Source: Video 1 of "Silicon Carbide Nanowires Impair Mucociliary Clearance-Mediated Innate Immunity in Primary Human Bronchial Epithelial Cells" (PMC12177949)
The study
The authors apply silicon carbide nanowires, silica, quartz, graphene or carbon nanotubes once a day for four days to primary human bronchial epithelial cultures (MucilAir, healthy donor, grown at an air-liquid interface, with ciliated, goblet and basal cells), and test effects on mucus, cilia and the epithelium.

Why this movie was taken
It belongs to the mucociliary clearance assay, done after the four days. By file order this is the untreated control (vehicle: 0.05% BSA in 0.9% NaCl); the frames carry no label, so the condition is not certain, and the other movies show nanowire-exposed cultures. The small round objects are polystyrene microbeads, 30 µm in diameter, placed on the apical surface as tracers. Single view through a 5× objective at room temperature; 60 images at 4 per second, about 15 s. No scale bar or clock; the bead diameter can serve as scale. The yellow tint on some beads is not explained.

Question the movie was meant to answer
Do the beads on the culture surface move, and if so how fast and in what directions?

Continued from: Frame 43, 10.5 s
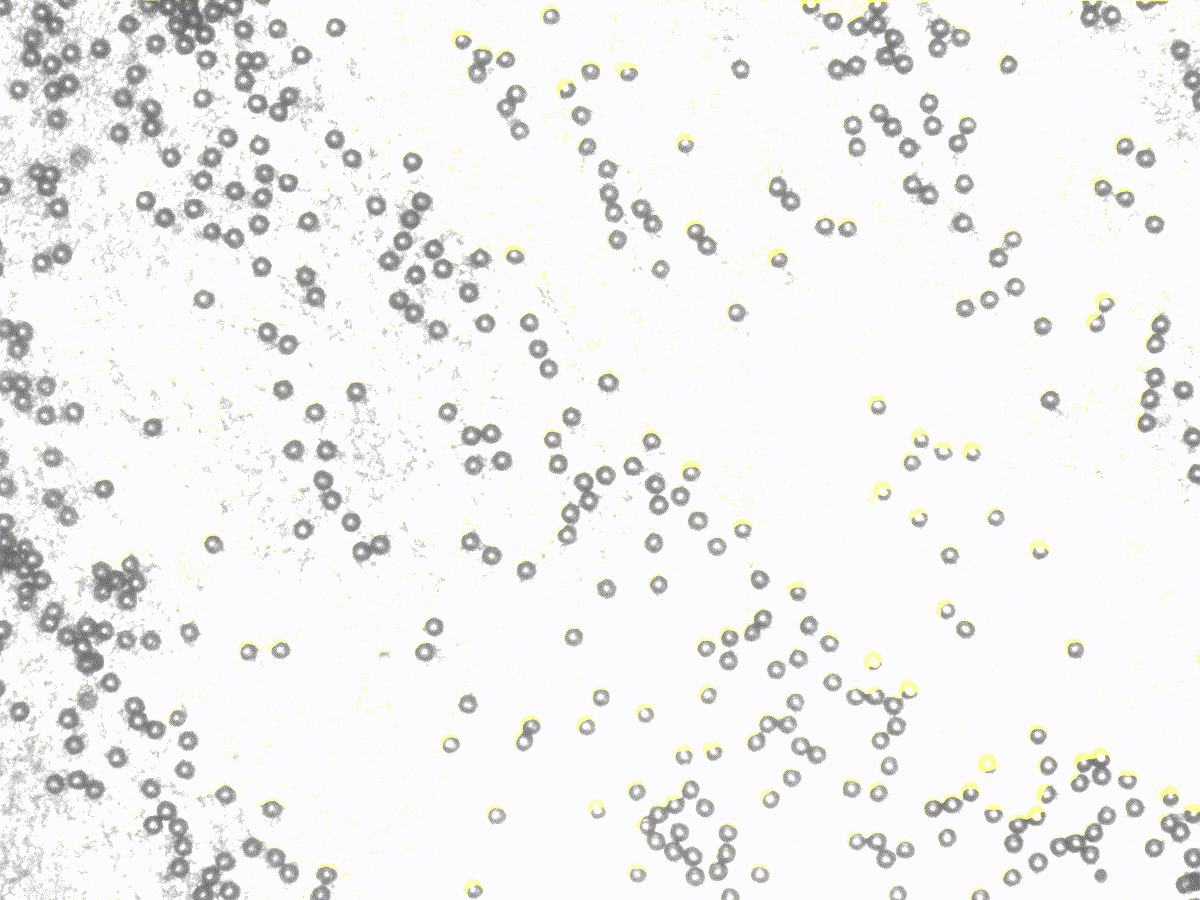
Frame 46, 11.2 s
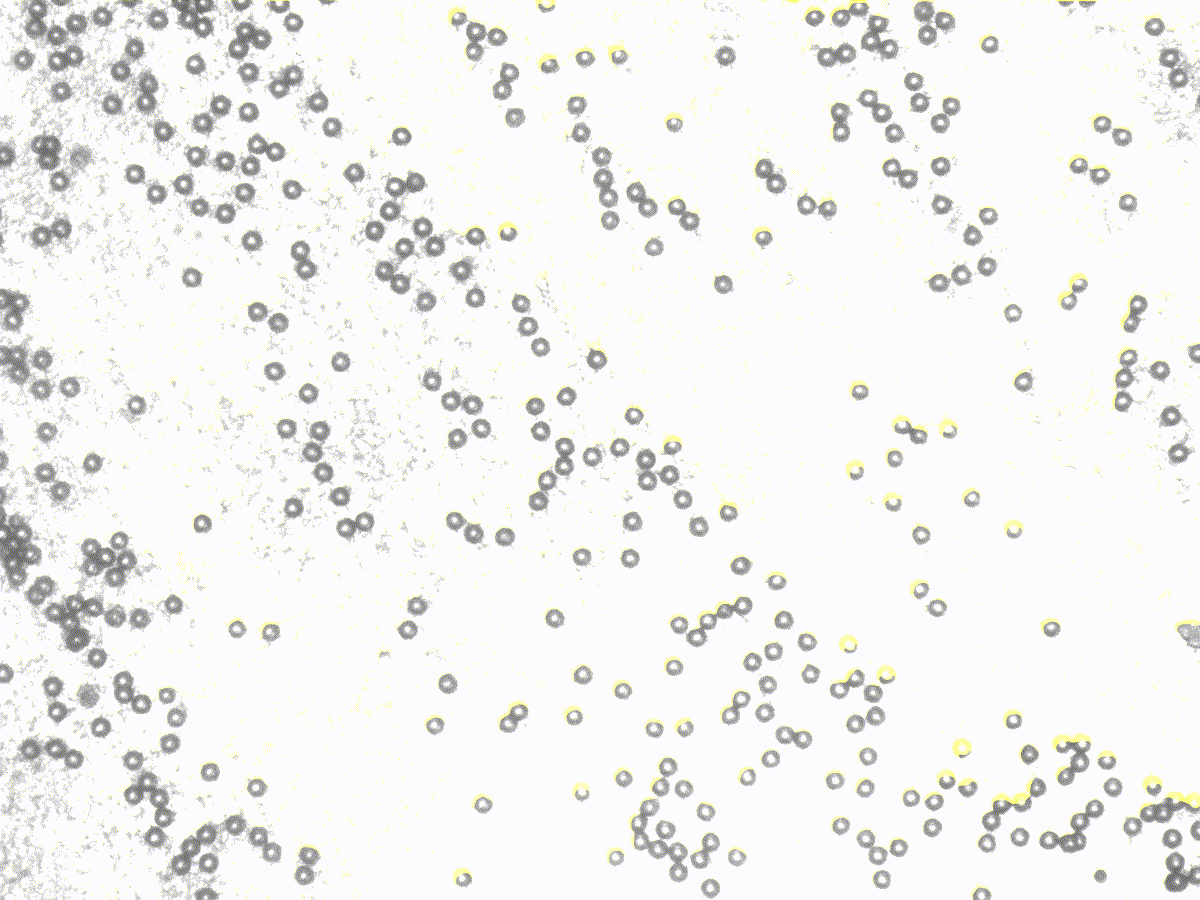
The cilia keep driving the load, and mucus still packs up where the flow slows and steepens in the upper middle. In one chain there, beads at the front climb at about 30 µm/s while the rear bead makes nearly 50, so the chain shortens. Upstream, on the right, one bead lags at about 40 µm/s among neighbours at 65-75, and two others close into contact. Compression at the bend fits mucus running into slower or differently driven mucus, while the lone laggard suggests a local restraint such as a tether.

Slip continues elsewhere. In the central stream, beads at about 80 µm/s draw up on others at 55-60 and straighten into a row. In the upper left, a bead at 80 pulls alongside one at 45.

A grainy body roughly a bead wide enters from the right margin and drifts inward, unlike the fixed dark bodies. It may be a mucus clot or shed cells, which would show the surface carrying its own material as well as tracers.

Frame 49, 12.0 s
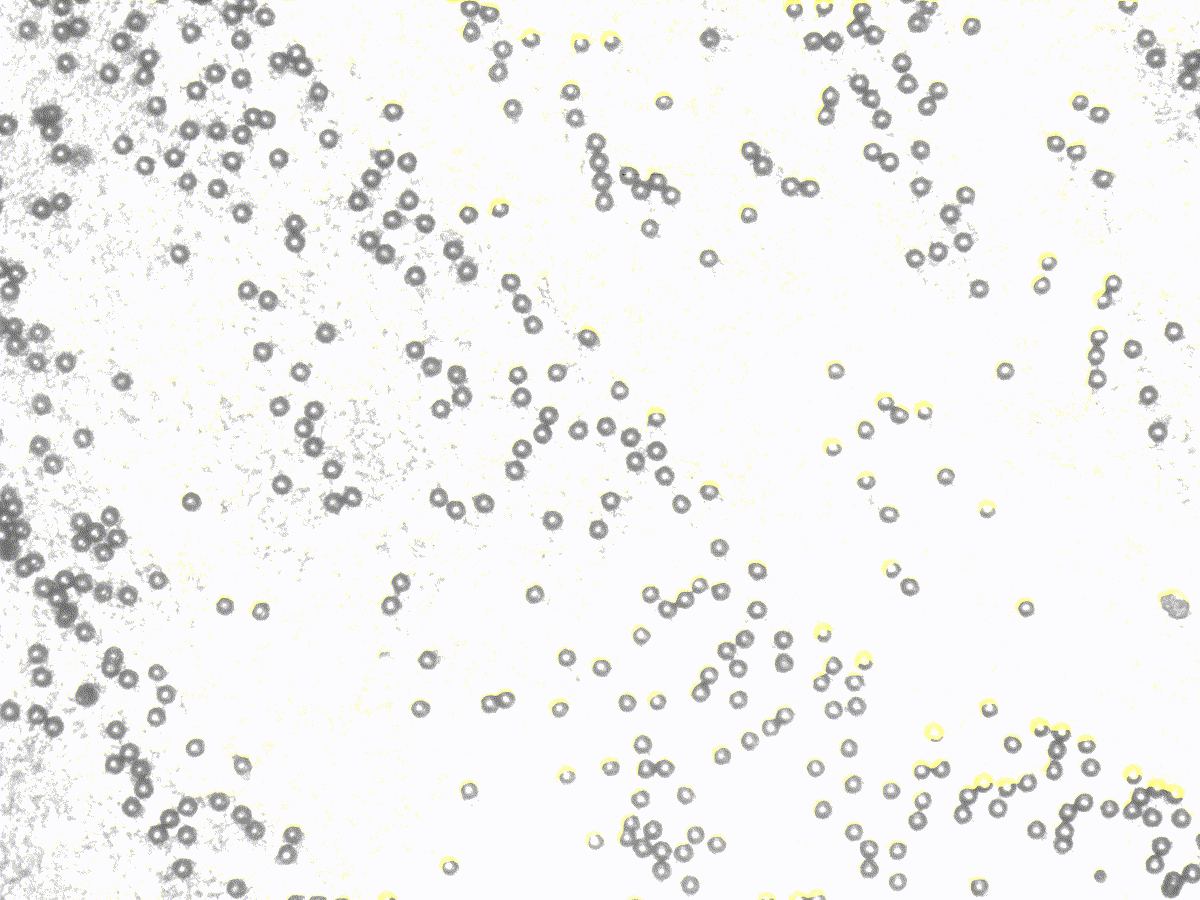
The mucus packing at the upper-middle bend is now clear in one place: a trailing bead pair at about 70 µm/s closes on a pair climbing at 38, and the two join into a four-bead zigzag. The gap narrows step by step, so faster mucus is being delivered into a slower piece rather than one bead jumping.

In the central stream the opposite happens: the front of a five-bead row makes about 90 µm/s and its rear bead 60, so the mucus stretches there. Nearby, a level pair swings diagonal as one bead lags at about 35. At the lower edge, the bead held for about 3 s moves off again, building up to roughly 30 µm/s, so even that hold was reversible.

The grainy body, now fully in view, lumpy and some 45 µm long, travels at about 70 µm/s. The cilia therefore carry this probable mucus clot or cell debris as readily as tracers. Near the left margin, a bead at about 75 µm/s comes to overlie a nearly still grainy body without slowing, suggesting the cargo rides above what moves slowly beneath.

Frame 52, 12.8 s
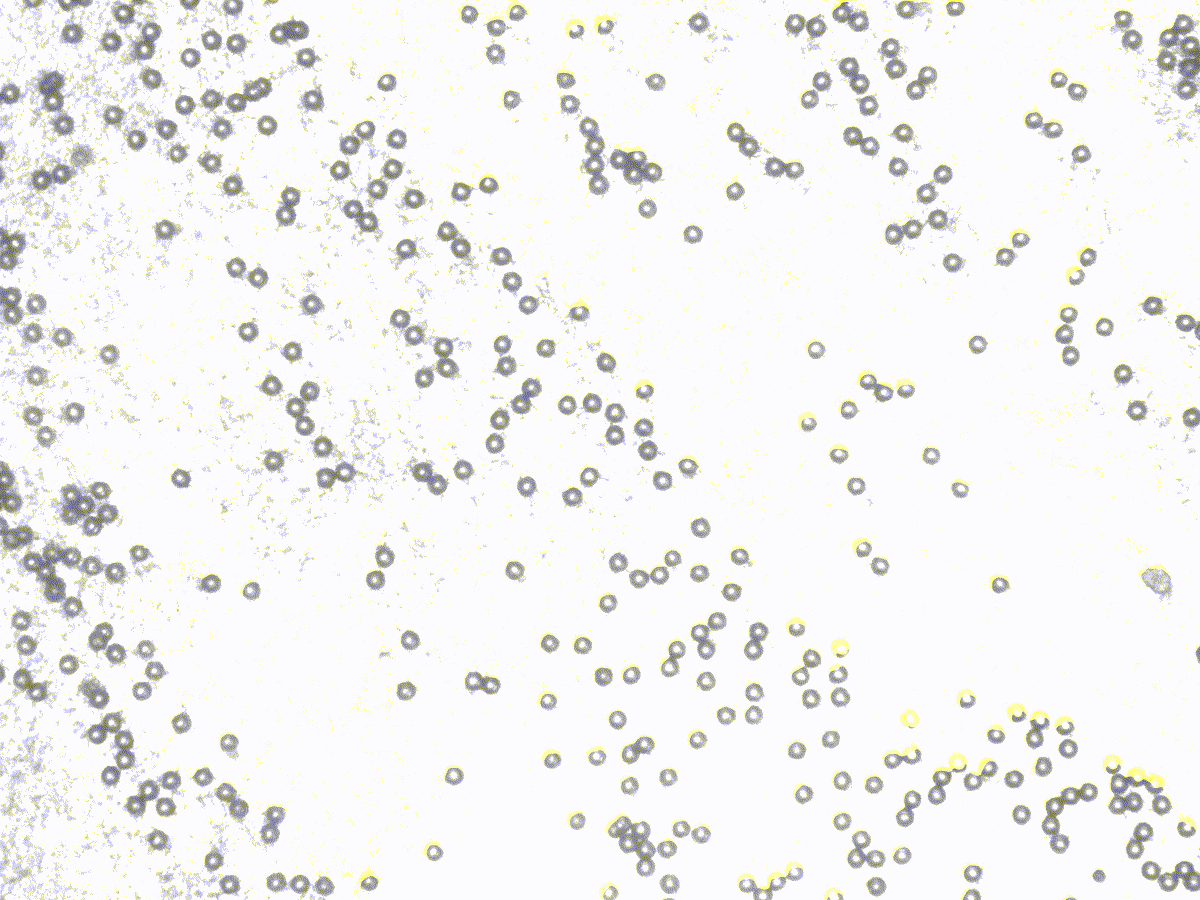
The cilia keep carrying the load without a stall, but the upper-middle bend now shows mucus sliding over mucus as well as packing. In the four-bead zigzag, the trailing pair still makes about 70 µm/s and the leading pair about 40, so the beads draw into a tight, partly overlapping knot. The packing I described at 12.0 s is therefore probably partly overriding, with the faster piece at a different depth.

Low in the central stream, a bead clump drifts almost straight left at only 35-40 µm/s, while beads just upstream of the bend climb diagonally at about 75. The five-bead row stretches further, its front at about 90 and its rear at 60. Cohesive mucus pieces driven or restrained unequally would explain both.

Near the left margin, the bead over the grainy body leaves at about 75 µm/s and another reaches it, while the body itself creeps at only about 5. This supports cargo riding clear of slower material beneath. The probable clot still travels at about 67.

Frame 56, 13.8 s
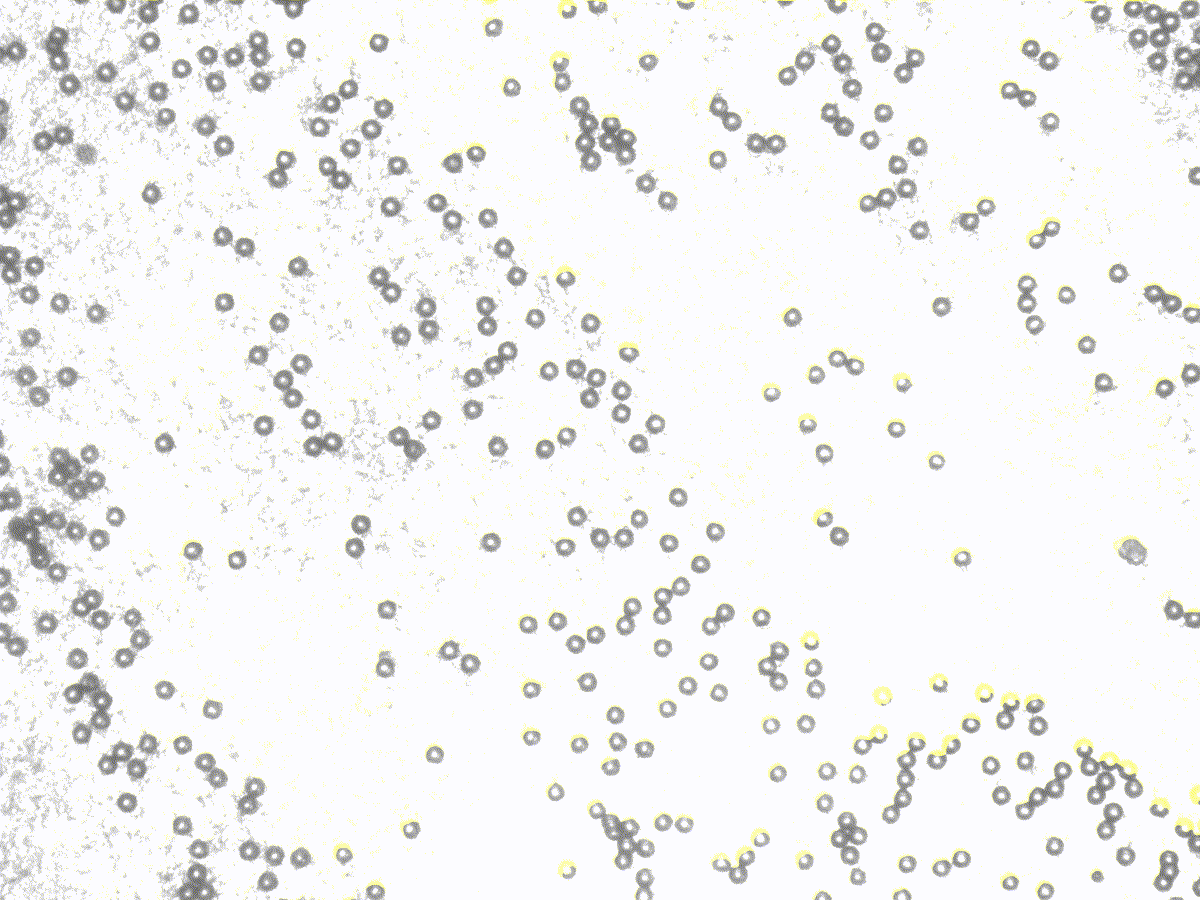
A fixed spot on the epithelium has caught a second bead. Right of centre, a bead approaching at about 60 µm/s slows from 12.8 s and almost stops, at 5-15 µm/s, within about 5 µm of where another bead was held at 5.2 s. Two different beads stopping at one place argue that the restraint belongs to the epithelium beneath rather than to one bead or a travelling strand. Two beads that passed about 35 µm to one side kept 45-70 µm/s, so the feature is narrow: a mucus tuft anchored to a goblet cell, a raised or sticky cell, or a very small unciliated gap. None of these is resolved, and no mark is visible there.

At the upper-middle bend mucus overrides mucus: the trailing pair of the knot makes about 70 µm/s and passes over or beside the leading pair at 35-40, drawing slightly ahead. Those slower beads match the adjoining column, so they probably belong to one cohesive piece beneath or beside the faster one.

In the central stream, beads near 95 µm/s close on others ahead at 50-70, so mucus compresses there too. The probable clot still travels at about 62, and beads near the left margin keep passing over slowly creeping material, so clearance remains uninterrupted.

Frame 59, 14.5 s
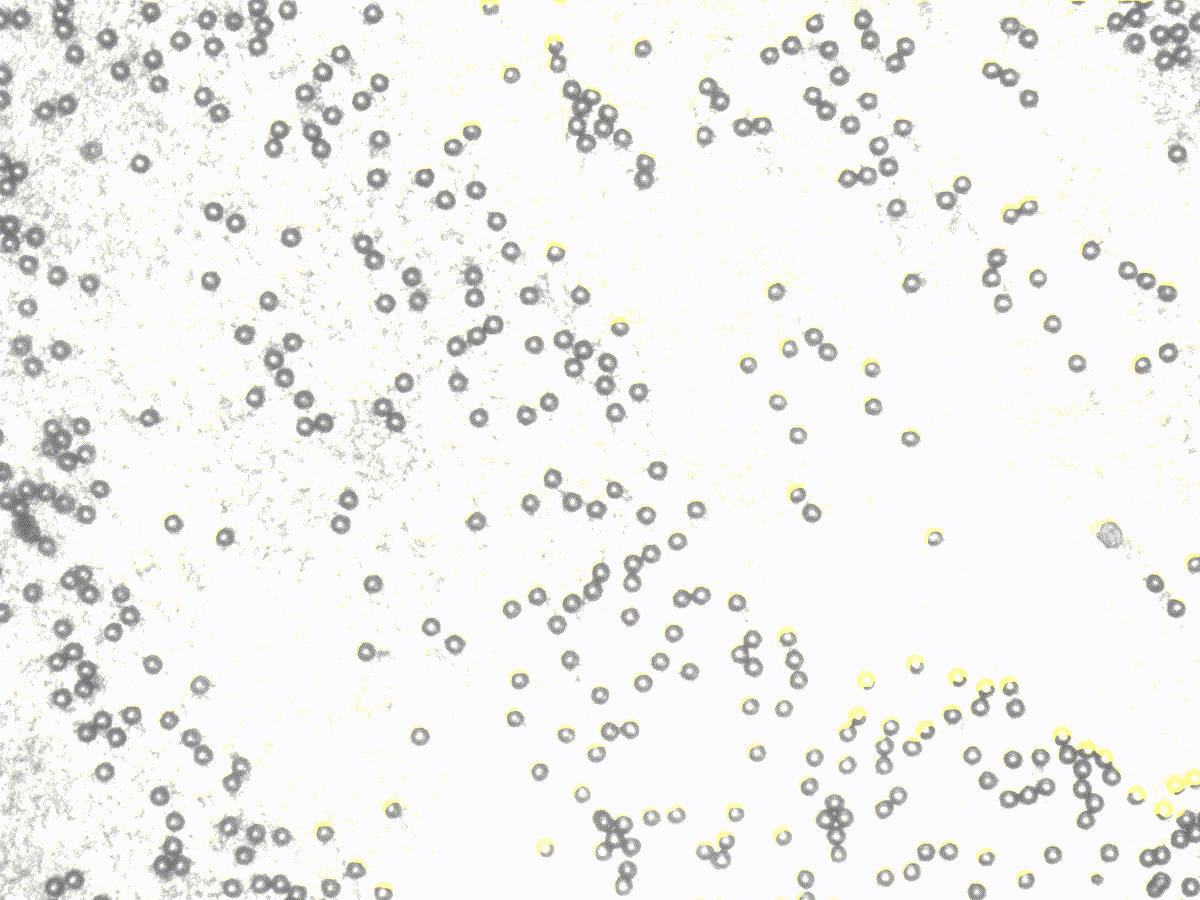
The cilia carry the whole load to the end without a stall, and the newly held bead right of centre did not stay held: every other bead I can follow there makes about 65-80 µm/s, and it has rejoined them. Two beads, 8.5 s apart, were each held for about a second at the same spot and then released, which fits a weak, narrow hold fixed to the epithelium, such as anchored mucus, a sticky cell or a very small ciliary gap.

At the upper-middle bend the two-speed sliding persists. Behind the bead cluster, one bead rises straight up at about 40-50 µm/s while its partner climbs diagonally at 70, swinging the pair upright; inside the cluster, beads near 70 advance past others at 40. Right-hand beads still arrive at 60-80, slowing to 30-40 farther on.

Low in the central stream, a clump creeps at about 20-45 µm/s and one bead catches and touches a slower neighbour. The probable clot travels at about 60, while the grainy body near the left margin creeps at about 5. No return flow appeared, so this field shows sustained directional clearance along a bend, with a full swirl unproven.

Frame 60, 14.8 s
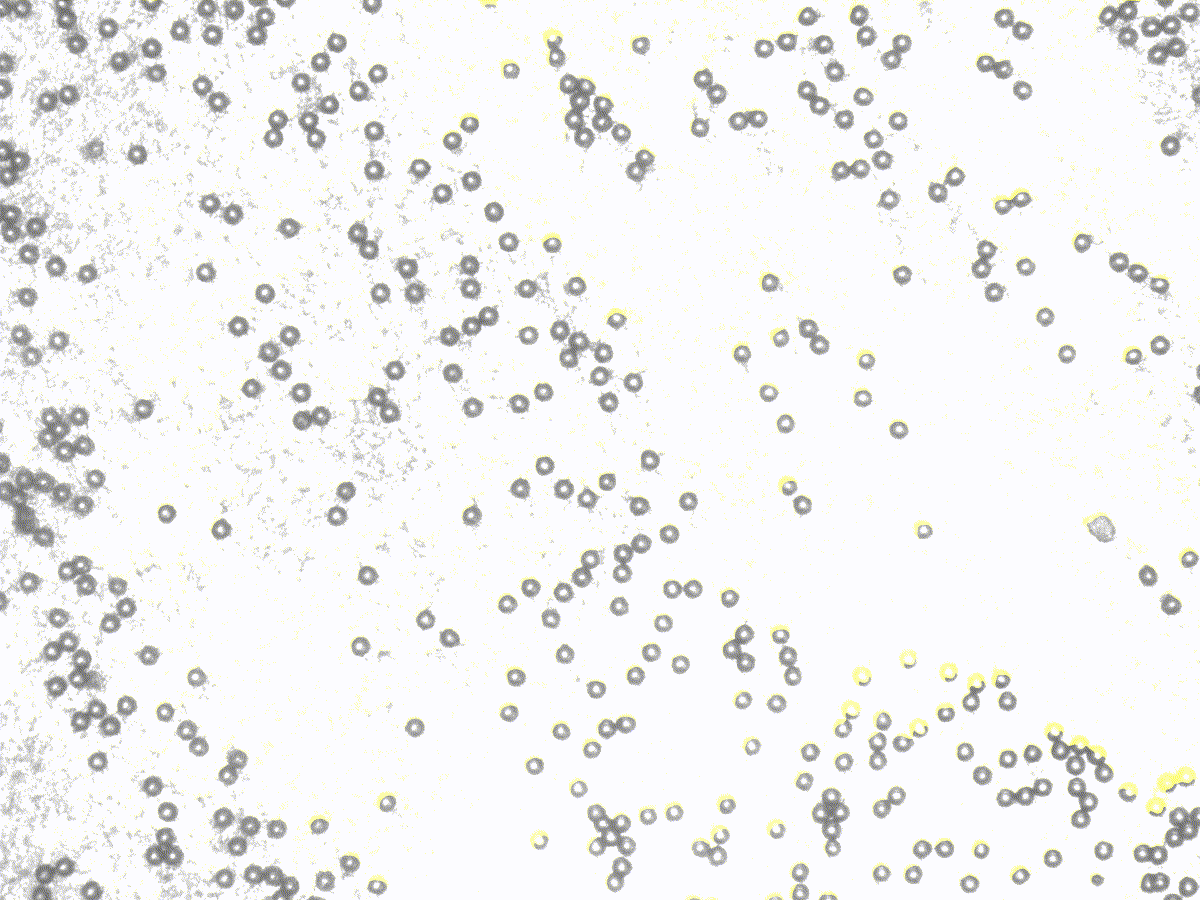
The cilia keep the mucus load moving through this last quarter-second, with no new arrest and nothing to overturn the earlier picture. Transport on the right makes roughly 60-100 µm/s, slightly above before, but over so short an interval that rise is within measurement error.

At the upper-middle bend the pair behind the bead cluster swings past upright: the upper bead rises at about 35 µm/s while the lower slips up and left at about 70, so two-speed sliding lasts to the end. In the upper-left region one bead at about 100 closes on a pair at 75. Low in the central stream, two beads creep at 20-25 beside a clump making about 55.

Near the left margin, a departing bead leaves a slowly creeping grainy patch behind, again suggesting cargo rides over slower material. The culture therefore clears steadily in one curving direction, while its mucus yields in pieces, probably through layering, and a few narrow places on the epithelium hold single beads for a while.

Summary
In airway epithelium, goblet-cell mucus forms a load that beating cilia push across the surface. Here the beads report that transport. Cilia and mucus are not resolved, so both are inferred. The surface layer moved throughout 0-14.8 s without a general stall, and its median speed rose from about 49 to 60 µm/s. The rise was largest on the right (about 40 to 65-70), while the upper middle stayed near 37. One compact bead clump can be followed from the start almost to the end near the left margin: it travelled about 0.73 mm, rising from about 42 to 61 µm/s while its heading turned by about 20°, so the flow bends.

The load did not move as one sheet. Neighbouring beads slid past or over each other along a shear zone (1.5-8 s) and at a bend (12-14.8 s), and the longest chain, straight until 4.5 s, bent and broke in two by 7.5-8.2 s. A slow right-hand patch (3.0 s) had sped up by 9.0 s, arguing against a wide, fixed ciliary gap there. Single beads were held and released: two at the same spot right of centre (4.5-5.2 and 13.0-13.8 s), one at the lower edge for about 3 s (8.2-11.2 s), and one slowed at a small dark body (1.2-2.2 s). A probable clot or debris entered at 11 s and was carried at about 60-70 µm/s.

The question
Yes, the beads move. Most travel at 35-80 µm/s, with extremes of about 20 and 100 and local near-arrests. They share one diagonal heading, more sideways in the lower-central stream and steeper near the left margin. The frames at 0.0, 3.8, 7.5, 11.2 and 14.8 s show this together, while a fixed speck and stationary surface texture rule out stage drift. No return flow appears, so a full swirl is unproven.

The movie answers motion, speed and direction clearly for this field. Tracked in a similar way, beads in the paper's two other movies make only about 15 µm/s (median) and about 1 µm/s, so this is the fast case, consistent with the untreated control. It answers only partly for the culture: it is one view for 15 s at room temperature, with the condition unlabelled. It does not show ciliary beating, and without the other movies it shows no treatment effect.

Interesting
1. A fixed spot that holds cargo. Two different beads, 8.5 s apart, each stopped for about 1 s within 5 µm of the same place, while beads passing about 35 µm to one side kept their speed. The shared place is clear; its nature is not. Mucus anchored to a goblet cell (MUC5AC is suggested to anchor mucus bundles in pig trachea, PMC5596833), a raised or sticky cell, or a very small ciliary gap would all fit. Test: image cilia and MUC5AC at such a spot, with and without a mucolytic such as DTT.

2. Slow bodies under fast cargo. Grainy bodies near the left margin, and the small dark body near the lower-right edge, creep at about 5 µm/s on average, in differing directions. Beads cross the lower of the left-margin bodies without slowing, but the dark body slowed some. They could be shed cells or mucus in a slow layer near the cilia. Moderately sure of the creep, unsure of identity. Test: nuclear and mucin stains with z-stacks.

3. Two-speed sliding. Overlapping beads passing at about 40 and 70 µm/s suggest separate mucus layers, in fluid deep enough to stack 30 µm beads. The sliding is clear; layering is probable, and added liquid may contribute. Test: depth-resolved imaging with labelled MUC5AC and MUC5B, varying the added volume.

